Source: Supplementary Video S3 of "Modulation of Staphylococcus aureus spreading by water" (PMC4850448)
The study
S. aureus has no flagellum, yet its colonies can expand over soft agar. The authors grow wild-type and mutant strains on soft tryptic soy agarose plates and examine the colonies by microscopy to study how this spreading happens.

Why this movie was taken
It is one of three movies of strain HG001 colonies of different ages (20 min, 2.5 h and 4 h after inoculation); this is the 4 h one. HG001 is the parental strain, able to spread on soft agar. Two microlitres of bacteria were put on a 25-ml plate with 0.4% agarose and cultured at 37 °C. Phase contrast, 400x magnification, Zeiss Axioskop microscope with a Sony NEX-5N camera. No fluorescent marker or stain is described. Single panel: a round field of view on a black background. No clock or scale bar is visible in the frames supplied; the frame interval is not stated. About half of the 901 frames are repeats. The paper does not say which part of the colony is in view.

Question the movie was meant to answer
How are the bacteria arranged in a colony of this age, do they move, and if so, in what manner?

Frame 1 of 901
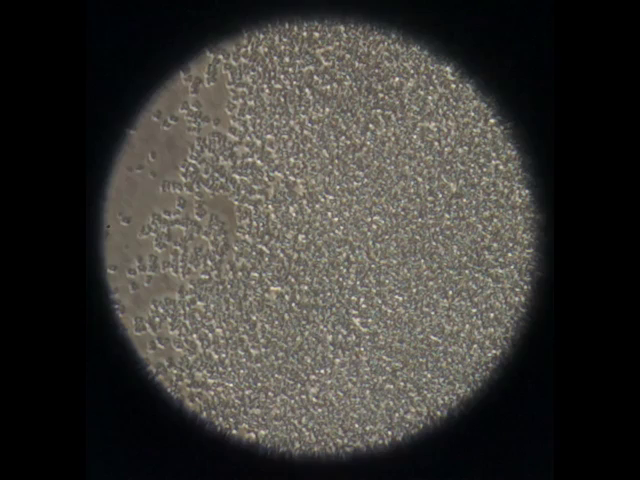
Staphylococcus aureus cells are non-flagellated cocci about 1 µm across. They divide in successive perpendicular planes, and daughters often stay attached, giving pairs, tetrads and irregular clusters. On soft agarose, the parental strain HG001 can nevertheless expand its colony. From other work, phenol-soluble modulins, surfactant peptides under control of the Agr quorum-sensing system, help S. aureus spread by lowering surface tension, while growth pushes neighbours outward. The movie asks whether cells in a 4 h colony move and, if so, whether they jiggle thermally, drift with surface liquid, are pushed by growth, or travel together in some more organised way.

The population is already crowded across most of the field, so closely packed that single cocci are hard to separate; some may be stacked, though phase contrast alone cannot settle that. Along one side the crowd breaks into a ragged margin, where small clusters, short rows and a few isolated cells or pairs lie on open agarose, and bare pockets remain between groups. This is probably the colony's edge, although a gap inside the colony would look similar. The uneven margin fits patchy growth of clusters that merge, but also cells detaching from the crowd. One frame cannot show movement, so the scattered cells and bare pockets are the places to watch.

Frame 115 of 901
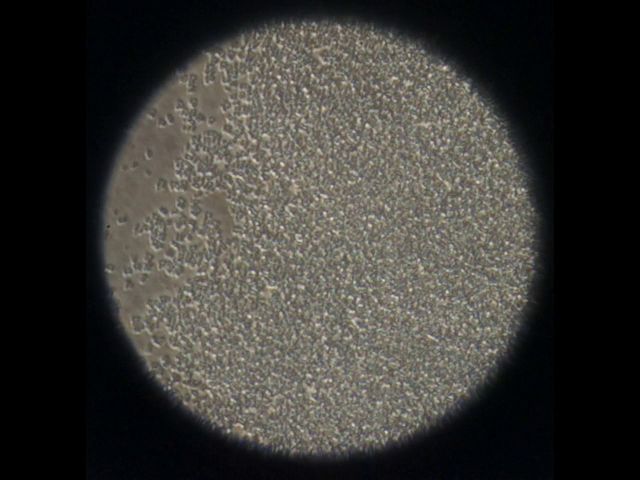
The whole colony shifts together toward the sparse side, and its margin advances with it by a little over half a cell width. Isolated cells and pairs on the open agarose move about as far or slightly farther, in smooth paths without visible thermal jiggling, and the dense pack moves by nearly the same amount. Growth pressure does not easily explain this, because cells touching no neighbour move at least as far as those in the pack. More likely the colony is carried as a whole, either by a shared surface film or simply because the plate drifts under the microscope. Without a landmark in the agarose, I cannot separate the two.

Against that shared shift, neighbouring groups differ slightly in how far they go, and some clusters and a short row at the margin change spacing, which suggests that their contacts are loose. The large bare pocket persists, and I see no completed division. Single cells in the dense interior cannot be followed, so exchanges between close neighbours remain possible there.

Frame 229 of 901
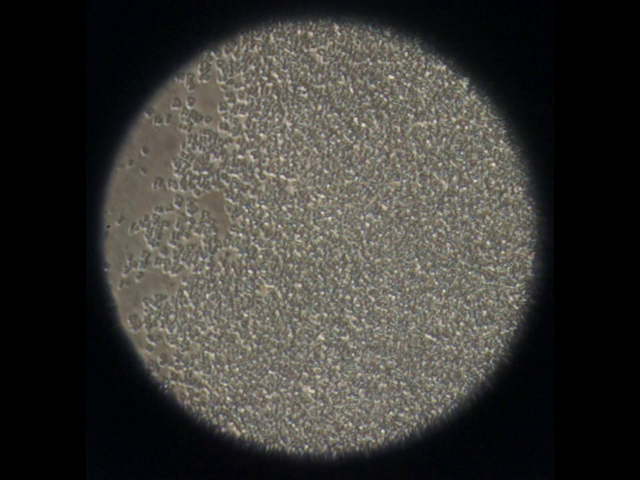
The crowd keeps creeping toward the sparse side, and it now appears to loosen as it goes rather than move as a rigid sheet. Clusters around the bare pockets shift by about a cell width, while recognisable features deeper in the pack shift noticeably less. That gradient weakens my earlier idea that plate drift alone explains the motion, since drift would carry every cell equally, although some drift may still contribute.

Beside the uppermost pocket, clusters that were pressed together become easier to tell apart, and a small gap appears in the crowd just below the large pocket, though a slight focus change could exaggerate this. The pockets travel with their bordering cells and do not fill in. Isolated cells still move with the crowd without contact, so pushing by dividing neighbours is not enough. A thin liquid film, perhaps made more spreadable by secreted surfactant, probably carries loosely attached cells outward; I see no self-directed movement.

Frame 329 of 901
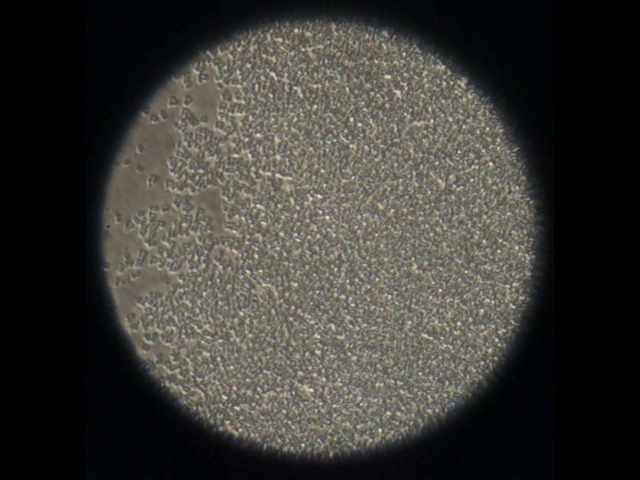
The colony keeps creeping toward the sparse side as a cohesive layer, and its pace roughly doubles late in this interval across the whole field at once. Such a shared surge points to something that carries all the cells together, whether liquid, gel or plate, more than to growth, which should not jump so quickly. Isolated cells, pairs and the borders of the large pocket move together by most of a cell width, while the far side of the pack moves about four-fifths as far as the margin. This mild stretching repeats that of the previous interval, and plate drift alone would not produce it.

The cells' connections near the margin seem weak enough to give way: a small cluster that ended a row just above the large pocket now stands apart on bare agarose. The gap below that pocket persists, and the bare pockets largely keep their shapes, so cells are neither swimming into open space nor visibly filling it by division.

My earlier preference for a liquid film was too firm, because agarose shrinking as it dries could also carry touching and isolated cells together with a gradient. Film flow remains plausible, but a mark fixed in the gel would be needed to decide.

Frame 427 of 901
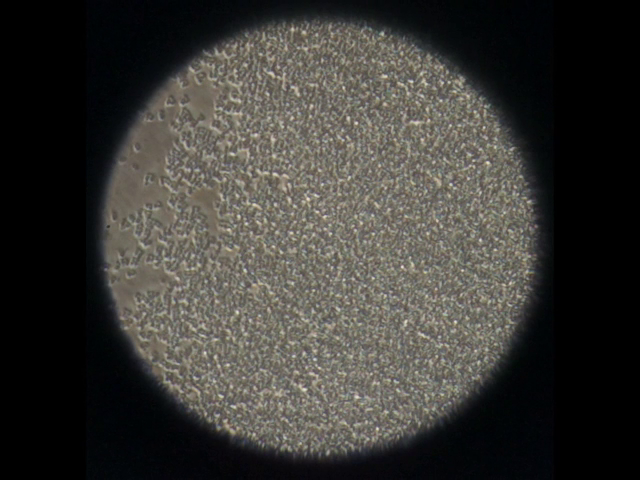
The colony keeps travelling as one loosely joined layer toward the sparse side, and its pace falls back from the recent surge. Isolated cells on bare agarose again move less than to about a cell width with the crowd and largely keep their spacing. The margin, the middle of the pack and the far side all shift by nearly the same amount, so the mild stretching of the previous intervals has faded here, and plate drift regains some weight beside film flow and gel shrinkage.

What drift cannot produce is a change in shape. The inner border of the large pocket advanced slightly more than its outer border, so the pocket lost about a tenth of its bare area, and the gap below it became smaller and more compact as cells occupied its outer part. Cells behind are probably being pressed forward by growth or carried by liquid, though a small focus change may contribute. The layer loosens in places and closes up in others. I see no clear division and no cell travelling on its own.

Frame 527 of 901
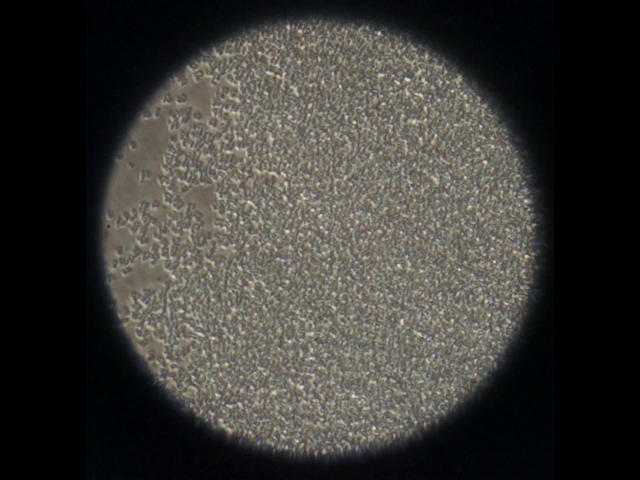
The colony keeps creeping toward the sparse side as a loosely joined layer, and the stretching returns: the far side of the pack moves only about three-quarters as far as the margin. The cohesion is partial, because patches several cells across move together and each patch travels a little faster or slower than the next. Isolated cells on bare agarose again travel with the crowd, so pushing through direct contact still cannot be the whole explanation.

The clearest rearrangement is well inside the pack, inward from the lowest pocket, where a pale open patch becomes a small ring of cells around an opening. Below the uppermost pocket, clusters look more clearly separated, and near the lower margin a small gap within the pack becomes wider. The gap below the large pocket stays open and flattens into a slot. Plate drift moves every cell equally, so these local changes imply uneven flow or pressure on top of any drift. I see no clear division or independently travelling cell.

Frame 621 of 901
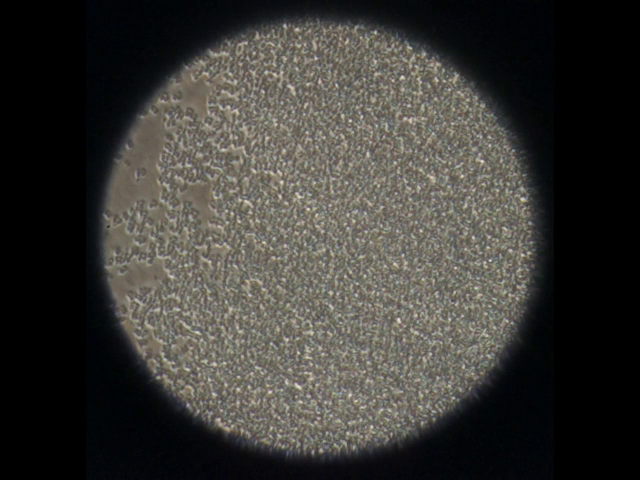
The colony keeps moving slowly toward the sparse side as one loosely joined layer. Isolated cells on bare agarose move about as far as the pocket borders, roughly a cell width or less. Those cells have no neighbour pushing them, so film flow, gel movement and plate drift all remain possible. The far side of the pack now moves as far as the margin or slightly farther, so the stretching of the previous interval has gone.

Local arrangement is the better evidence about the layer itself. Well inside the pack, inward from the lowest large pocket, the small opening ringed by cells is present from the start of the interval and persists as it is carried along, so these neighbours keep their positions while the layer travels. A small gap nearer the margin, just above that pocket, becomes better defined, probably because weak attachments let neighbours part under uneven flow or pressure. The larger pockets neither fill nor merge, so growth has no visible effect here, and no cell makes an independent excursion.

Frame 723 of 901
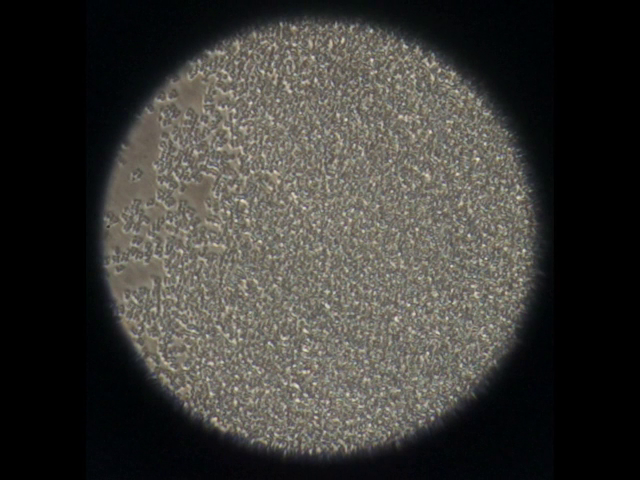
The colony shifts again toward the sparse side, but now the rear of the pack gains on the front: the far side moves about a third farther than the margin. The layer is therefore being slightly compressed rather than stretched along its direction of travel, which uniform plate drift cannot do. Growth behind the margin, liquid flow that slows toward it, or gel strain could. The isolated cluster consists of several lobes that travel as one unit, so attachments left after division probably still hold it together.

Cells also rearrange near the margin. The uppermost pocket shortens by roughly a fifth as the pack below it closes in, so open agarose is being covered here by cells moving in, and possibly by new cells. At its lower border two clusters stand farther apart, while a small opening above the next large pocket becomes hard to recognise. Weak contacts yielding to uneven pressure or liquid flow would explain both, though focus has changed a little. The ring-shaped opening deeper in the pack persists. I see no clear division or self-directed movement.

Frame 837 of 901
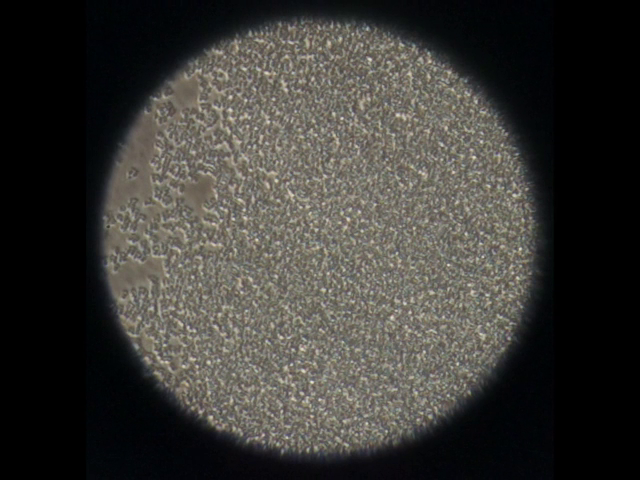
The colony again creeps toward the sparse side, and its cells move unevenly, so the layer deforms as it travels. The cells bordering the uppermost pocket shift by about a cell width, and the isolated cluster a little less, keeping its distance from the margin. The inner borders of the next large pocket and the lowest pocket stay nearly in place, while the far side of the pack keeps moving at least as fast as the margin. The slow places are thus local, around those two pockets, and do not form a gradient with depth. Plate drift may contribute, but it cannot produce these local differences.

Between those two lower pockets, clusters spread apart and expose more bare agarose, and inward from the uppermost pocket an oblique cleft becomes clear in the pack. Over the same interval the uppermost pocket shrinks further. Weak contacts yielding to uneven liquid flow, gel strain or pressure from behind would explain openings and closings side by side. The isolated cluster still travels as one unit and has turned, so it now looks more compact and angular. I see no clear division or independently travelling cell.

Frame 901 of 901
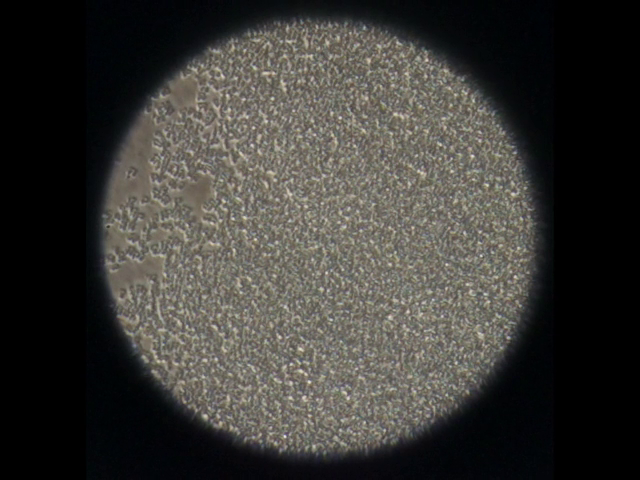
The colony ends the movie still creeping toward the sparse side as one loosely joined layer, somewhat more slowly than before. The isolated cluster and the border of the uppermost pocket move by less than a cell width, the inner border of the lowest pocket barely moves, and the far side of the pack shifts slightly more than the margin. Cells at the front are therefore not pulling away from those behind.

Cells also part locally: below the lowest pocket, an existing narrow cleft between two rows grows longer and clearer, the oblique cleft inward of the uppermost pocket stays open, and a small opening near the lower margin becomes crossed by cells. Uneven flow, gel strain or pressure acting on weak contacts could do all of this, with focus contributing. The isolated cluster looks less closed, so its cocci may have shifted slightly while staying together.

Across the movie, crowded, non-flagellated cells move collectively and in one direction, with small rearrangements, and none travels independently. The motion looks passive. What carries them, liquid film, gel or plate drift, remains unresolved; growth may contribute, but I see no clear division.

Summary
*S. aureus* cocci have no flagellum, so surface cells can be displaced by growth, liquid flow or movement of the gel, while attachments left after division hold them in groups. In this 4 h colony, a crowded pack gives way at one side, probably the colony edge, to small clusters, pairs and isolated cells (frame 1). The layer creeps toward the sparse side throughout, totalling about five cell widths by frame 901. Its pace is not constant: it roughly doubles across the whole field near frames 300 to 350. In several early intervals the margin moves 20 to 30% farther than the far side (frames 115 to 329, 427 to 527); from frame 621 the far side moves farther, so no gradient lasts. A cluster at the end of a row separates by frame 329 and then travels ahead of the margin. The uppermost pocket loses about a third of its bare area between frames 1 and 901, while the large pocket changes shape but keeps its area. Elsewhere clusters part and clefts open (frames 723 to 901), so the contacts yield locally. Real elapsed time is unknown.

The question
The movie answers this partly. The arrangement is clear: a dense pack with a ragged margin of clusters, pairs and few isolated cells (frames 1 and 229), although stacking cannot be judged. The cells do move, collectively and in one direction, as one loosely joined layer (frames 1, 229, 527, 723 and 901). Isolated cells follow smooth paths without visible thermal jiggling, and no cell swims, reverses or crosses open agarose independently. What carries them is less clear. In the companion 2.5 h movie, most cells drift past a minority stuck to the surface, which shows liquid carrying them. At 4 h I find no stuck cells to serve as a reference, so plate drift or gel movement could supply part of the shared motion. Flow is plausible, because HG001 colonies on the same 0.4% agarose hold enough water after 3 h to run downhill when tilted (PMC7026375). Changes in pocket shape and spacing, and the different steps of neighbouring patches, show real movement within the colony.

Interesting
First, the uppermost pocket closes from below while the large pocket keeps its area (frames 1, 621, 723 and 901). Neighbouring cells moving in, or growth, may be covering bare agarose unevenly. I am fairly sure of the shrinkage, less so of the cause. Timed imaging with beads fixed in the gel, with and without a division inhibitor, would test it.

Second, patches several cells across move together, each by a slightly different amount, and surges in pace are shared by the whole field. Cells may be mechanically linked over short distances within a common flow. I am confident of the patches, less so of the flow, since a moving plate could also surge. The same beads would separate the two.

Third, clusters part in some places while crowding in others, for example the cleft below the lowest pocket, visible from about frame 329 and longer by frame 901. Adhesion between cells may be weak enough to yield to uneven stress. I am moderately sure of the parting. Spreading is greater without certain surface adhesins (PMC3436756), so local strain could be compared in mutants lacking these or phenol-soluble modulins.

